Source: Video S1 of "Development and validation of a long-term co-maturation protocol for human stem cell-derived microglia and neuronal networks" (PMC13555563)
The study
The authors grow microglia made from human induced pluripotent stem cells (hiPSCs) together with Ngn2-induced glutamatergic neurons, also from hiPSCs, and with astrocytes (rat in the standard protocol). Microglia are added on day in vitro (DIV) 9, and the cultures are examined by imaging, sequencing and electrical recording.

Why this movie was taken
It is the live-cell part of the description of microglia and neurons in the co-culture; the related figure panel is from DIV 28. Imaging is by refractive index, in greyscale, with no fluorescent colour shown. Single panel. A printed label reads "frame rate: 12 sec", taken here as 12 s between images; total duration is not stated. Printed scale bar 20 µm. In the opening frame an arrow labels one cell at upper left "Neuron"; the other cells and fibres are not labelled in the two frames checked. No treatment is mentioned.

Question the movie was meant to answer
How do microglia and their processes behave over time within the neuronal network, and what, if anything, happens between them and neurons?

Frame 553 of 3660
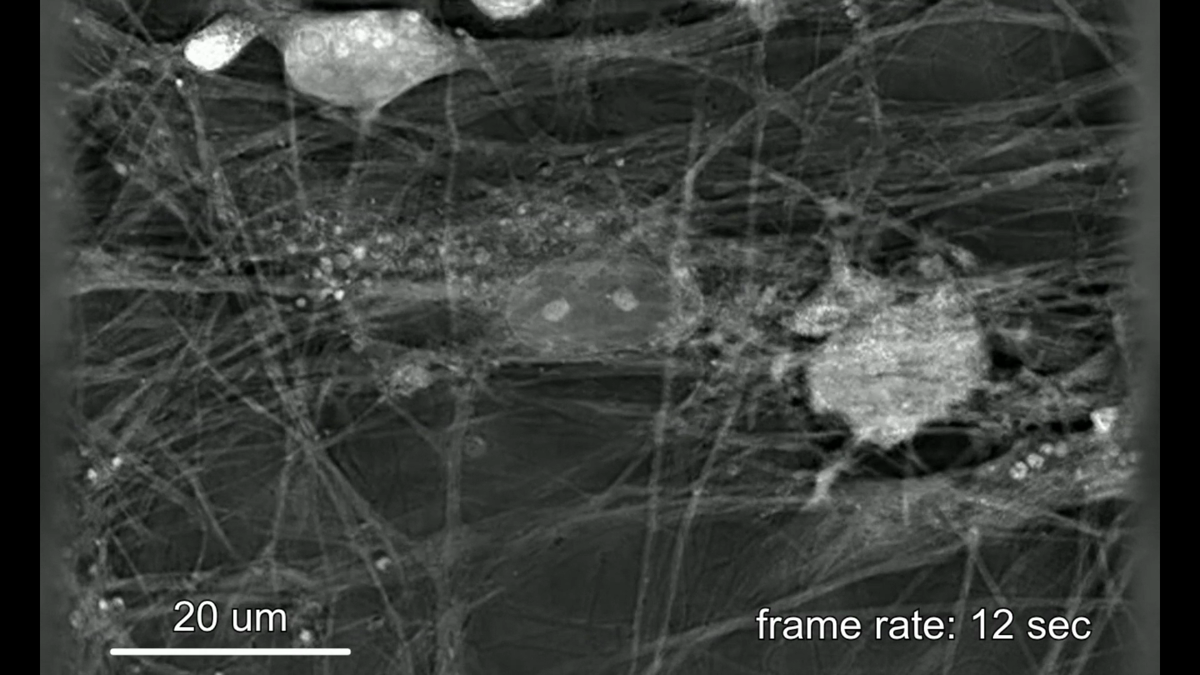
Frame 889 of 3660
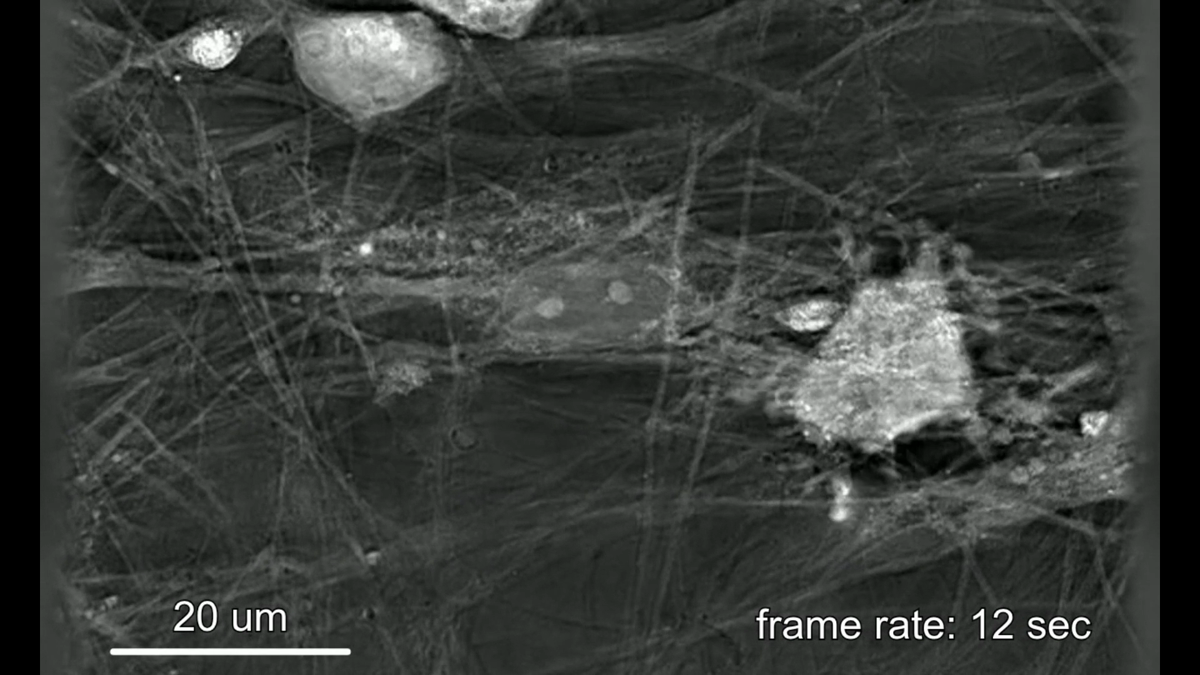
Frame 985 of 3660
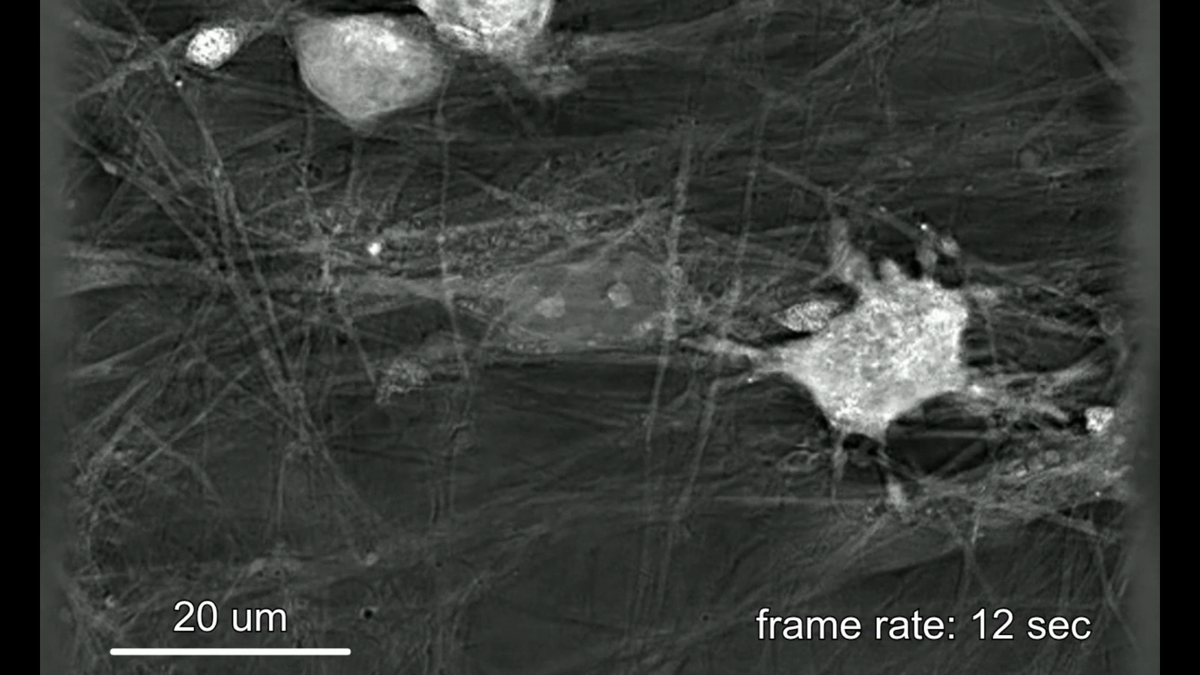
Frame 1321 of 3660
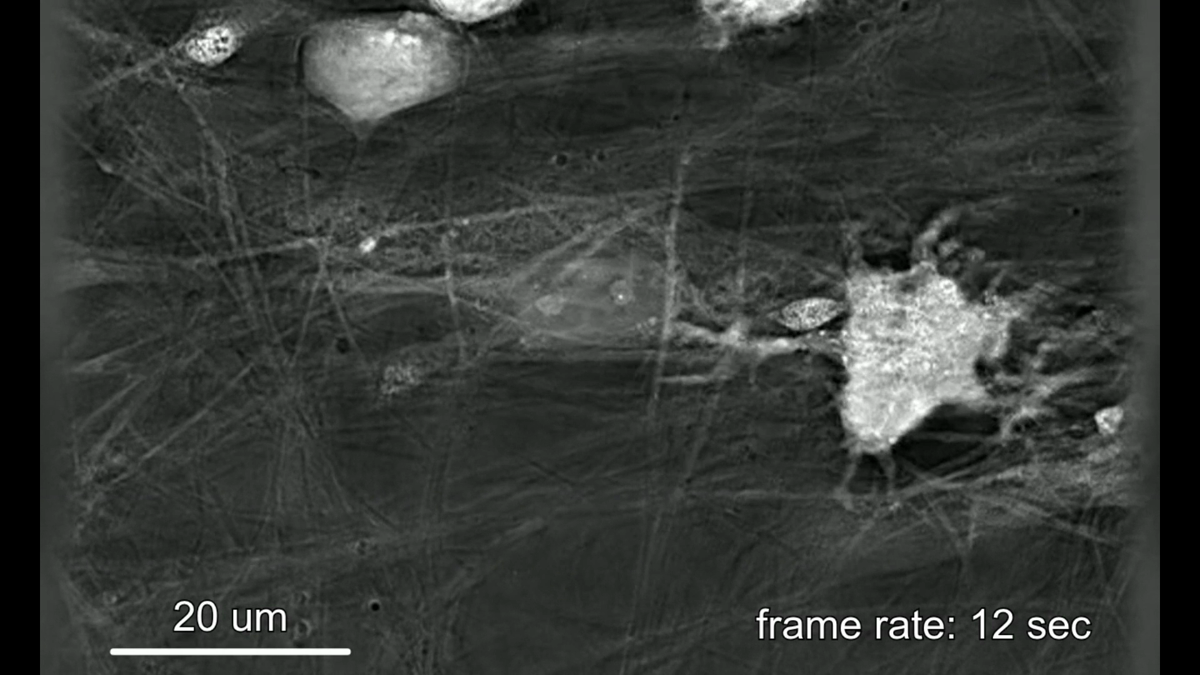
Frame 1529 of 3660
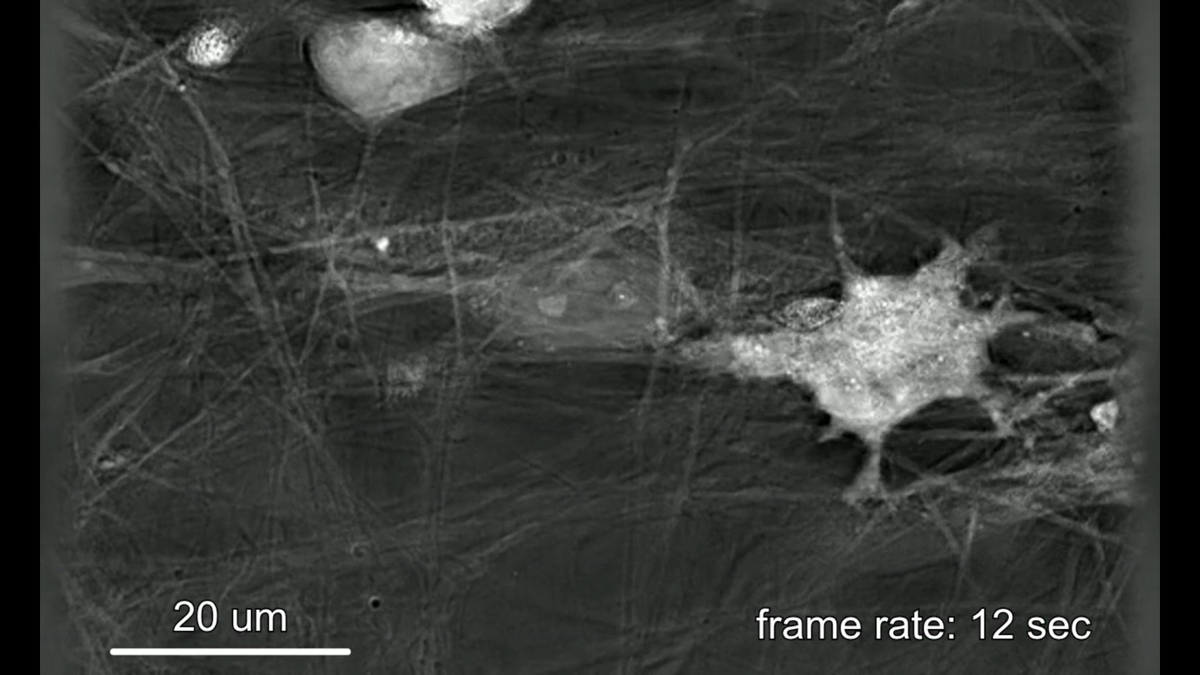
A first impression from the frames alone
A neuronal soma moves several micrometres in about an hour while its lower neurite becomes a straight, slanted trailing strand. The labelled soma starts spindle-shaped, loses its tapered end, rounds, becomes a teardrop and shifts about 6 µm away from the nearly stationary oval body. Its lower neurite becomes clearer and then slants back toward its earlier position, as expected for a soma pulled or crawling while its neurite stays attached. Ngn2 neurons at about four weeks are usually treated as settled. Network tension, active soma translocation or a push or pull from the adjoining dense cell could each cause this. Focus change may exaggerate the clearer neurite and the lost link, but not the change in distance to a stationary neighbour.

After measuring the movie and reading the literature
One neuron slides six micrometres in a shifting network
In a four-week-old human neuron–microglia culture, the one neuron that can be followed shifted about 6 µm away from its neighbour while the far part of its lower fibre moved less, in a network where other parts also moved by up to about 4 µm.

Two limits come first. This is one neuron in one movie, and every test of cause (depth stack, myosin block, neurite cutting, culture without microglia) is missing. What follows is a displacement, not a mechanism.

The labelled neuron, the only one fully visible, does move. Its separation from the oval body beside it grows from 13.5 to 19.6 µm with about 0.2 µm scatter. Template tracking gives 5.5–5.6 µm rightward from about frame 553; separate segmentation has the left edge advancing 7.5 µm and the right edge 5.4 µm. The two agree step by step (r=0.94).

The motion has stages. Until about frame 1300 the rear advances while the front holds, so the soma rounds. Both edges then advance together until about frame 2000. Fibre contrast collapses before frame 981 and is steady later, so the early rounding, fading link and clearer neurite are partly optical; the later translation is not. Figure 6D, from late in this field and with its fibres visible, shows the soma in the late position with the slanted neurite.

The lower neurite tilts from about 11° to 25°: its base moves about 3.6 µm and a point 7 µm further down about 1.5 µm (similar by a second method). It lags, but it is not a fixed anchor.

A recheck went against the idea of one mobile soma in a still network. A second oval body, by the labelled microglia, shifts about 4 µm left, much of it in the same interval, and a third 2.7 µm left (the first is a poor match by score but visible by eye). The glial nucleus moves 2.5 µm left and a bright dot 2.4 µm right. The network is remodelling. Landmarks do not converge cleanly on one point (p=0.13), and glial shrinkage does not lead the soma.

I favour unequal neurite or network tension over crawling, by inference: the process on the soma's right also shifts right. The dense cell above covers the soma's shoulder before the fast phase but shows no net travel; my area correlation could not have detected a subtle effect, so microglial involvement is neither shown nor excluded.

I found no report of this motion in the searched text, Figure 6 or the supplementary text. The nearest paper opened, PMC7118143, follows young human iPSC-derived neurons migrating. What remains new is one example at about DIV 28 with a lagging neurite: real, modest, and a caution when treating somata or background as fixed landmarks.

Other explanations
1. Autonomous crawling or nucleokinesis-like movement (about 17%). For: rear advance, then translation. Against: no growing leading tip is resolved; the right bundle also moves. 
2. Contraction of the underlying glial cell (about 10% as main cause; I first rated this lower). For: the distance between its bright dot and nucleus shrinks by about 5 µm in total, 1.3 µm of it while the soma moves 3.1 µm. Against: it shrinks 1.0 µm at 2000–2600 while the soma barely moves; lag-0 r=0.33 is inside the shift null (−0.70 to 0.46); the best correlation (0.67) has the soma earlier, not later. The dot's attachment to this cell is assumed. 
3. Dense, probably microglial cell at the top edge pushes or pulls (about 10%). For: it covers the soma's right shoulder at about frame 981, before the fast phase. Against: no net rightward travel (kymograph) and |r| of 0.32 or less between its visible area and soma speed; that negative does not count because the cell is cropped and the test had no positive control. 
4. Stage drift or field warping as sole cause (about 3%). Against: the adjacent oval moved 0.2 µm, others move in opposite directions. For: the field does deform by up to about 4 µm. 
5. Focus or tilt as sole cause (about 4%). For: fibre contrast is lost before frame 981 and apparent soma area falls 94.5→72–80 µm², so early rounding, lost link and clearer neurite are partly optical. Against: the fast phase comes later at steady contrast, and Figure 6D shows the late position with fibres visible. 
6. Stress or shrinkage: may add to the smaller area; cannot move both edges the same way. About 3% as main cause.

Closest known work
Nearest opened: PMC7118143, time-lapse of migrating human iPSC-derived dopaminergic neurons, with cell-body shape tied to movement. Same: soma motion and shape in human iPSC neurons. Differs: 42–54 h after plating neurospheres, no microglia. Left as new: one example at about DIV 28 in an Ngn2 neuron–astrocyte–microglia network, with a lagging lower neurite. 
PMC11790904 (opened at passages): leading-process extension raises membrane tension and drives somal translocation through myosin II in rodent olfactory interneurons. Same: process tension and soma movement. Differs: migratory young neurons in Matrigel; tension was not measured here. 
Abstracts only, not opened: PMC7490296 (forces in neuronal migration), PMC5478281 (axon tension and bundling), PMC4109015 (microglia displace synaptic terminals), PMC4768090 (label-free microglia imaging in neuron–astrocyte cultures). 
Search covered titles and abstracts only, so absence of this exact case is weak evidence.

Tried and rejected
Whole-field registration: landmarks move differently. Segmentation centroid: the mask merges with the dense cell at frames 841, 1471 and 1961. Upper-granule tracking jumped. Dense-cell area against soma speed: invalid as a negative. Glial contraction leading the soma: not found; the increments, if related, run the other way, though only one slow event is available. Field-wide convergence: not significant. Exact timing: weak period only.

